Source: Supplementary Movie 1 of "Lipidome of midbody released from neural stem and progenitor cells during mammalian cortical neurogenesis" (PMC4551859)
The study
The authors examine the lipid composition of midbodies (the central part of the cytoplasmic bridge joining two daughter cells at the end of division) from the embryonic mouse brain. They also ask on which side of the midbody membrane the lipid phosphatidylserine (PS) lies, in embryos and in cultured cells.

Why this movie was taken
To follow PS over time in living, dividing cells. The cells are mouse neuroblastoma Neuro-2a stably expressing MKLP1-GFP (green), a core midbody and central spindle protein; midbodies are identified as bright green spots. Annexin V-Cy5 (red), which binds PS exposed on the outer face of a membrane, was added to the medium at the start. Single panel: bright-field combined with both epifluorescence channels, 40x water-immersion objective. Frames are 12 min apart; the printed clock runs from 0 to 228 min. No scale bar is visible in the frames supplied.

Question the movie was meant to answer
Does Annexin V-Cy5 signal appear at the midbody during or after division, if so when, and what happens to the midbody over time?

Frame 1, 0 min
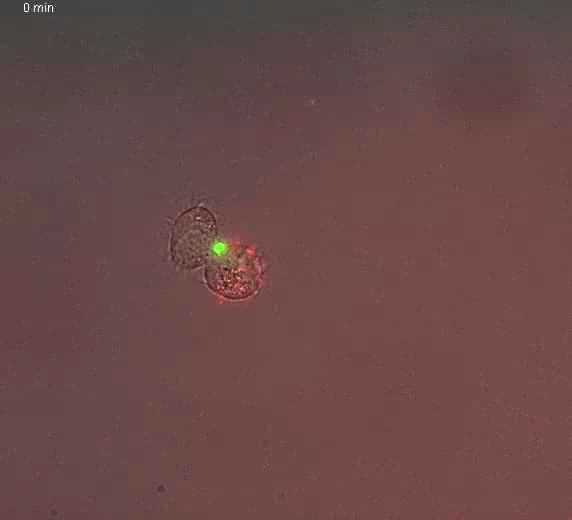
These two Neuro-2a daughters are in late cytokinesis, with MKLP1 already gathered at one point where they meet. MKLP1 is the kinesin subunit of centralspindlin. It bundles the antiparallel microtubules of the central spindle and, as the furrow closes, is packed into the midbody, where centralspindlin anchors the plasma membrane of the bridge and recruits later cytokinesis factors (PMC4395295). Here nearly all the visible MKLP1-GFP sits in one compact spot near the outer side of the contact between two closely pressed cells, which implies that the furrow has ingressed; bright field does not resolve the membrane between them, so full closure, or an already cut bridge, cannot be told.

Healthy cells keep PS on the inner leaflet with flippases, and scramblases can expose it. Annexin V cannot cross an intact membrane, so it reports PS facing outward, and the experiment asks whether the midbody ever becomes such a site.

The midbody shows no distinct Annexin V signal yet, although bright GFP and the glow of unbound probe in the medium could hide a weak one. The daughters differ, however: one carries Annexin V patches along its edge, some close to the midbody, and grains over its body, while its sister has almost none. That cell may be locally exposing PS, be stressed, or carry PS-rich debris or internalised probe; its smooth, intact outline gives no clear sign of death.

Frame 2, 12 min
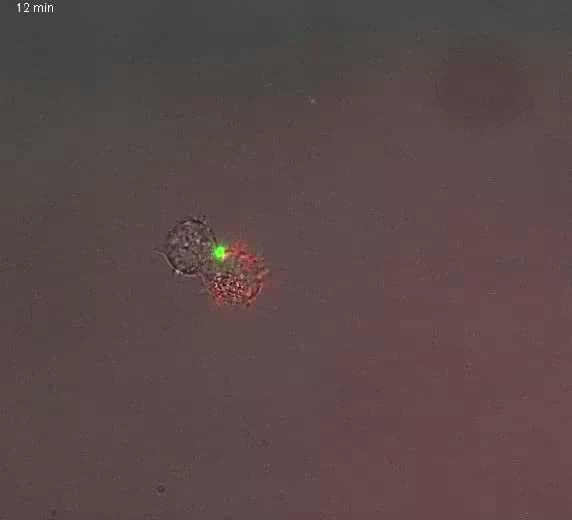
The Annexin V-positive daughter now shows PS label along more of its margin, while its sister stays nearly free of it, so the daughters still differ although both share the same medium. The labelled cell's edge has also become rough and spiky, so the smooth outline noted earlier no longer argues against stress. The change could be ordinary post-mitotic ruffling, early damage, or partly a focus shift. Continued probe binding to PS already exposed could also add signal without new scrambling.

The midbody persists as one compact MKLP1-GFP spot at the contact, so its core has been neither dispersed nor visibly released. Annexin V now reaches its side facing the labelled daughter, with slight overlap at the rim. That may be the first PS exposure on the midbody or adjoining bridge membrane, but the neighbouring cell edge blurring into the spot would look the same.

The unlabelled sister has rounded further and carries a thin process on its far side, probably a retraction fibre or early re-adhesion.

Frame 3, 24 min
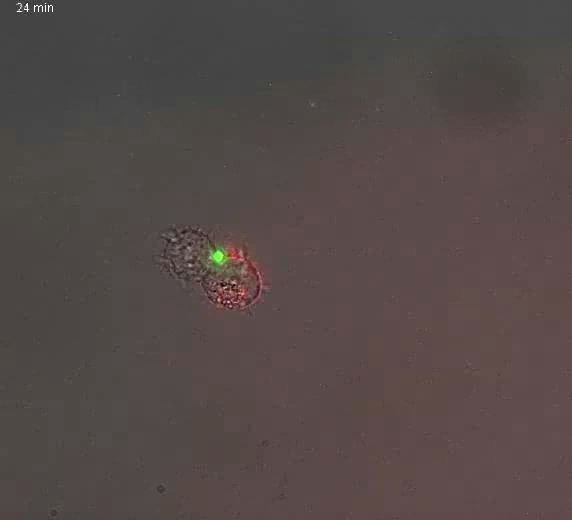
The labelled daughter keeps exposing PS over part of its surface. Annexin V now follows its outer margin as a thinner, more continuous line, with grains still scattered over the body, a pattern that fits probe bound to plasma membrane as well as patches or internalised probe. Its edge is smooth again, while the sister has turned rough and fringed yet stays almost free of Annexin V. Surface roughness therefore does not track PS exposure, which weakens the earlier hint of damage; protrusive activity or blebbing during re-spreading, or a focus shift, is more likely.

The midbody remains one compact MKLP1-GFP spot at the contact, with no sign of release or breakdown. A short Annexin V-positive stretch still runs up to its side facing the labelled daughter, but the rim overlap seen at 12 min is no clearer. PS exposure thus reaches the midbody's neighbourhood, probably on that daughter's membrane, without yet being shown on the midbody itself.

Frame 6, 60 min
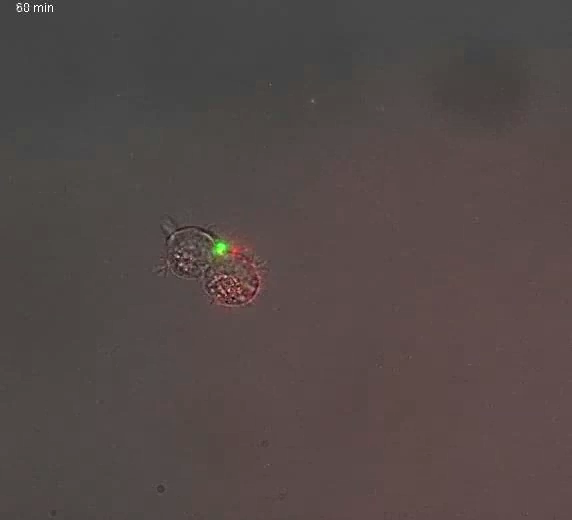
The midbody stays anchored between the daughters for at least an hour after we first saw it, so its MKLP1 core is stable and neither released nor engulfed. It has edged slightly toward the outer side of the cleft and looks a little less regular, probably because the daughters are re-packing and tilting the bridge; a focus change could alter its shape too. Whether the bridge has been cut still cannot be seen.

Annexin V remains asymmetric. The labelled daughter keeps its PS-positive margin, weaker in places, and a concentrated patch sits right beside the midbody on that side. This patch has fluctuated but kept returning there, so a persistent PS-exposing site next to the midbody is plausible, though still not on the MKLP1 core itself.

The labelled daughter's Annexin V grains overlie a cluster of granules within its outline, which favours some internalised probe. Both cells keep intact outlines with fine protrusions, so nothing suggests overt death.

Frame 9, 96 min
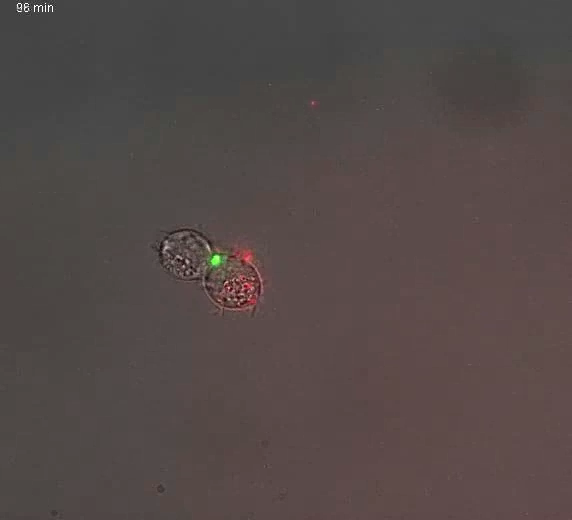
The labelled daughter keeps her PS label on the surface while the grains over her granule cluster vary from frame to frame. Annexin V along her outer margin is about as strong as at 60 min. The grains have become brighter puncta, clear by 84 min and brightest now, though similar bright grains were already present at 24 min. Some probe has probably been taken up into endosomes or lysosomes, but puncta on her upper or lower surface, or a focus change, would look similar, and nothing shows probe leaving the margin for the interior.

The Annexin V patch beside the midbody dimmed at 72 min, when its edge touched the MKLP1-GFP spot, returned by 84 min, and now lies farther along this daughter's margin, with a gap between it and the spot. That weakens my earlier suggestion of a persistent PS-exposing site at the midbody. A mobile membrane patch, or PS-rich debris clinging to the surface, is likelier; a speck fixed to the dish away from the cells also carries Annexin V.

The midbody has become compact again and stays in the cleft as the daughters shift around it. Its MKLP1-GFP signal is about a third lower than at 60 min, through loss of protein, bleaching, or a move out of focus. It still shows no distinct PS exposure of its own, and neither release nor engulfment is visible. The sister remains almost free of label.

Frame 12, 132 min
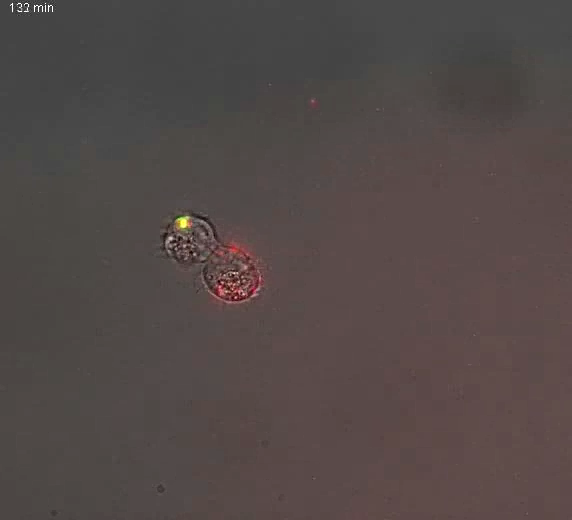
The midbody has left the cleft and now exposes PS, the first convincing Annexin V signal on the MKLP1 spot itself. It sank deeper into the cleft at 108 min and was back near the outer side at 120 min, its core still without distinct label, although a small Annexin V-positive piece then lay against its flank facing the labelled daughter. By 132 min it has moved nearly a cell diameter and lies near the sister's far edge, with Annexin V over the spot and on both flanks. Such a move away from the contact strongly suggests that the bridge was cut on at least the labelled daughter's side, leaving the sister with the remnant, though the cut itself is not visible.

The sister is otherwise almost unlabelled, so this exposure is local. Scrambling on the remnant's membrane could cause it, as could a tear during abscission that let Annexin V reach inner-leaflet PS; spread from the labelled piece beside it, or picked-up PS-rich debris, is less likely. In other cultured cells, released midbodies expose PS strongly whereas telophase midbodies do not (PMC6639393), which fits this order. The remnant may sit on the sister or already be engulfed.

The sister briefly became angular with a process, then rounded again. Annexin V on the labelled daughter's margin is somewhat stronger than at 96 min.

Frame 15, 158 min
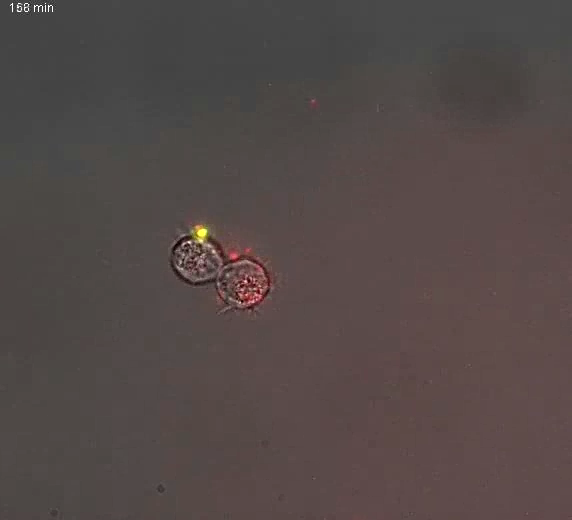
The midbody remnant is now riding on the outside of the sister cell with PS exposed, rather than being engulfed. From 144 min the MKLP1-GFP spot protrudes beyond the sister's outline, away from the contact between daughters, and it stays there through 168 min on the printed clock. This makes the engulfment I allowed at 132 min unlikely and strengthens the case for a cut bridge, while some tether or adhesion probably holds the remnant to the sister.

Annexin V now overlaps the MKLP1 spot more fully and has persisted for 36 min, so the exposure is not a passing contact. GFP bleed-through is unlikely, because the equally compact spot lacked this signal earlier. By 168 min a small Annexin V-rich, MKLP1-poor piece adjoins it, perhaps leftover bridge membrane. Scrambling and a tear remain indistinguishable.

The sister's surface is otherwise almost unlabelled. On the other daughter, the marginal patch becomes discrete spots just outside the outline, favouring clinging debris or shed vesicles.

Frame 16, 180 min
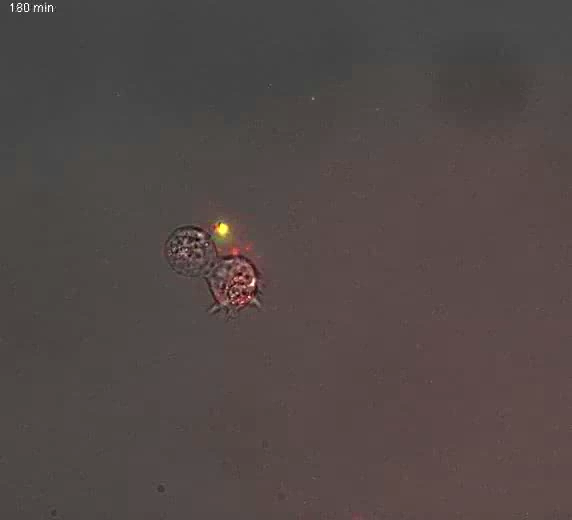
The midbody remnant is working loose from the sister, with PS still exposed. The MKLP1-GFP spot sat against her edge in the previous frame. It is now just outside both outlines, separated from her by a visible gap and displaced toward the other daughter, farther than either cell shifted. This strengthens the case for an extracellular remnant, but not yet for full release, since it stays close to the pair. A faint MKLP1 haze below the spot could be leftover bridge or tether, or merely out-of-focus light. My earlier assignment of the remnant to the sister is therefore less secure: it could be tethered to either daughter.

Annexin V still overlaps the spot, and the Annexin V-rich, MKLP1-poor piece still flanks it, so the two probably travel together.

The labelled daughter has become angular, with short processes opposite the sister, probably adhesion or retraction fibres. Her Annexin V grains remain over the granule clusters, while the sister stays almost unlabelled, so PS exposure on the remnant does not reflect general exposure across that cell.

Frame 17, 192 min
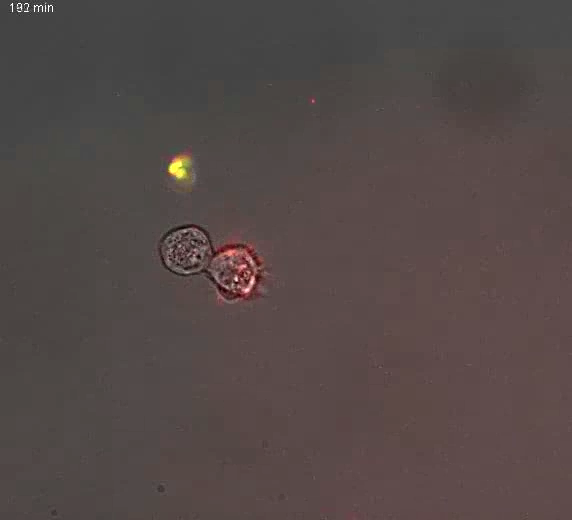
The midbody remnant has now been shed into the medium, still with PS exposed. In one 12-min interval the MKLP1-GFP spot moved from just outside the pair to about a cell diameter beyond the sister, while the daughters barely shifted. A jump that large fits detachment followed by passive drift, so the last bond to either daughter has probably broken, although a long, thin tether would be invisible here.

Annexin V travels with MKLP1, which shows that the exposed PS belongs to the remnant or membrane attached to it, and not to a nearby cell edge. The remnant looks larger and lobed, perhaps because it tumbles or drifts out of focus; fragmentation is possible but not shown.

The daughters remain in contact without it, so their adhesion does not depend on this midbody. The labelled daughter's PS-positive margin has brightened and a bleb-like bulge has appeared on her edge, making stress more plausible again. The sister remains smooth and almost unlabelled.

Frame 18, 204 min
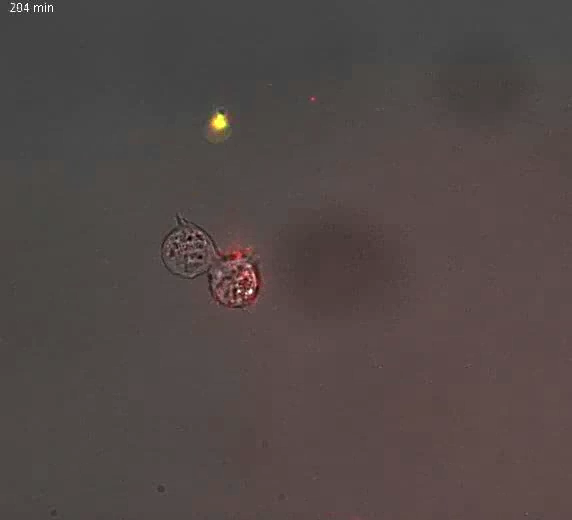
The shed midbody remnant keeps drifting away and still exposes PS. The MKLP1-GFP spot moved more than another cell diameter and is now about two diameters from the nearest daughter, while the daughters moved far less. That supports full release, since any remaining tether would have to be very long. The remnant has returned to one compact spot with a dim halo, so the lobed look at 192 min was probably tumbling or defocus rather than fragmentation. Annexin V still overlaps MKLP1 72 min after it first appeared there, so the exposure does not depend on contact with either cell; whether scrambling or a membrane tear caused it stays open.

The labelled daughter has lost her bulge, which looks more like a transient bleb than progressive death. Her surface PS is now densest in an irregular patch near the contact, and grains remain over her granules. The sister has put out a short process, probably protrusive or adhesive, and stays almost unlabelled.

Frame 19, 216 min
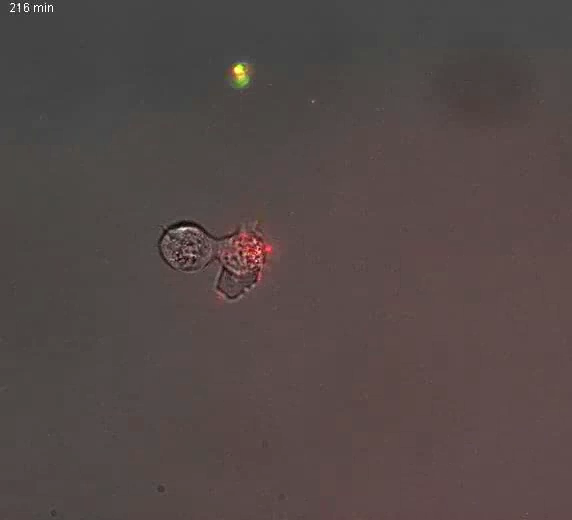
The shed midbody remnant keeps drifting, about another cell diameter from the daughters, and now shows two parts: a compact spot where Annexin V overlaps MKLP1-GFP, and an adjoining rounded MKLP1-GFP body with much less Annexin V. The dim halo at 204 min lay in the same place, so I was probably too quick to call the lobed look at 192 min tumbling or defocus. The second part may be a swollen piece of bridge membrane holding MKLP1, with PS exposed mainly at the core, though defocus, or movement between the two fluorescence exposures, could still produce it.

The labelled daughter has drawn her granular body away by about half a cell diameter, leaving a clear, angular lobe almost free of granules over part of the ground the body covered at 204 min. The lobe has Annexin V mainly at its edge. It is probably cytoplasm or a thin lamella held by adhesions as the body contracts, rather than a new protrusion; a bleb is less likely given its angular shape. Her Annexin V grains stay with the displaced granules, which supports internalised probe. Her body now covers the former patch near the contact, so its fate cannot be judged, and a bright spot sits on her far edge.

The sister has withdrawn her process, keeping only a fine spike elsewhere, and remains almost unlabelled. The move has drawn out a neck between the pair, about 0.4 of a cell diameter wide, far broader than a typical midbody bridge. Adhesion could make it, as could cytoplasm left continuous by an incomplete or reopened furrow.

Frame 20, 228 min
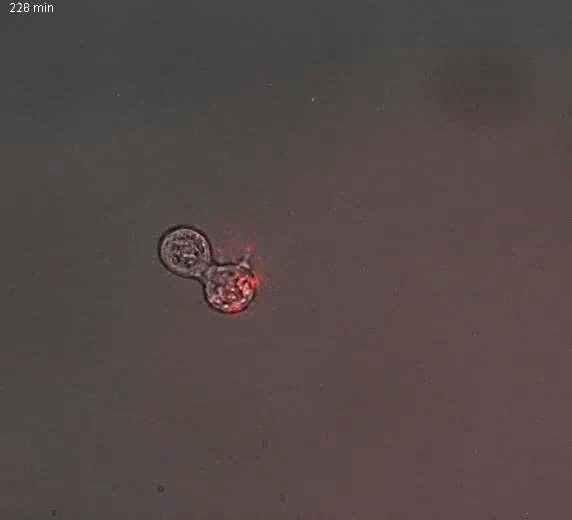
The midbody remnant has gone from view, either out of focus or carried past the field edge. It was bright at 216 min, about one and a half cell diameters from the edge it was heading for, and its steps had shortened from about 1.5 to 1.0 cell diameters, so leaving the field would need a faster drift again; floating out of focus is at least as likely, and sudden breakdown less so. No MKLP1-GFP spot has reappeared on either daughter, so nothing suggests recapture. Its PS exposure was therefore followed for 84 min, from first clear detection to the last sighting, beginning while it was still beside the sister and continuing after release.

The labelled daughter's granular body has returned to almost the place it held at 204 min, filling the clear lobe and rounding up. The lobe therefore did not lead a net translocation; her body pulled away and came back within about 24 min, more like cortical contraction or a passing shape change than directed migration. Her granules and Annexin V grains returned together, further favouring internalised probe, and the bright spot on her far edge came with her. Faint Annexin V remains around her 216 min position beside a short trailing process, probably PS-positive membrane or debris left behind.

The sister stays round and almost unlabelled. The neck persists without any visible midbody, still about 0.4 of a cell diameter wide.

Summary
During cytokinesis, centralspindlin, including MKLP1, is packed into the midbody between daughters, while healthy cells keep PS on the inner leaflet. At 0 min MKLP1-GFP already formed one compact spot at the contact, implying an ingressed furrow. Through 120 min the midbody stayed in the cleft without distinct Annexin V on its core, although one daughter carried PS label on its margin and granules throughout and some of this label touched the midbody's flank, most clearly at 12, 72 and 120 min. By 132 min the midbody had moved toward the sister's far edge and bound Annexin V. It protruded outside her from 144 to 168 min, separated slightly by 180 min, and by 192 min lay about a cell diameter away. It drifted on, still PS-positive, to 216 min, and was out of view at 228 min. This sequence fits bridge cutting, local PS exposure on the remnant, then shedding into the medium; the cut itself was never visible. The labelled daughter's body pulled aside and returned between 204 and 228 min. The daughters stayed joined by a neck, and the sister remained almost unlabelled.

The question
The movie answers partly: clearly on timing and fate for this one midbody, but not on mechanism. Annexin V first convincingly labels the midbody at 132 min, well after MKLP1 was packed at the contact, and persists through 216 min. The change falls within one 12-min interval: Annexin V signal over the spot, relative to MKLP1-GFP, was 0.56 to 0.77 up to 120 min and 1.0 at 132 min. The overlap at 168 min, and especially the shared movement at 192 and 204 min, shows that the PS belongs to the remnant or its attached membrane. No frame through 120 min shows distinct label on the core, though bright GFP could mask a weak one. In other cultured cells PS is likewise exposed on released midbodies but not on telophase ones (PMC6639393). The midbody was released, with no engulfment seen; 228 min shows only its absence. Whether exposure preceded abscission, and whether scrambling or a membrane tear caused it, stays open.

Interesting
1. One daughter binds Annexin V throughout while the other hardly does. This could mean unequal stress, inherited membrane or probe uptake. The asymmetry is certain; its cause is not, and it may be incidental. Test: follow many pairs from metaphase with a viability dye and an endosome marker.

2. PS exposure appeared about 60 min before clear release, as the midbody left the cleft. Cutting one side of the bridge may trigger exposure. The order is fairly secure here, the causal link speculative. Test: image microtubules and ESCRT-III with Annexin V at shorter intervals, delay abscission, remove scramblases, and add a membrane-impermeant dye to detect tears.

3. A neck still joins the daughters after the midbody is gone. At 216 and 228 min it is about 0.4 of a cell diameter wide, far broader than a typical midbody bridge. It could be adhesion, or continuous cytoplasm from an incomplete or reopened furrow, which would mean shedding without complete separation. The neck is clear; continuity is unproven. Test: photoactivate a cytoplasmic dye in one daughter, and use electron microscopy on the same pair.

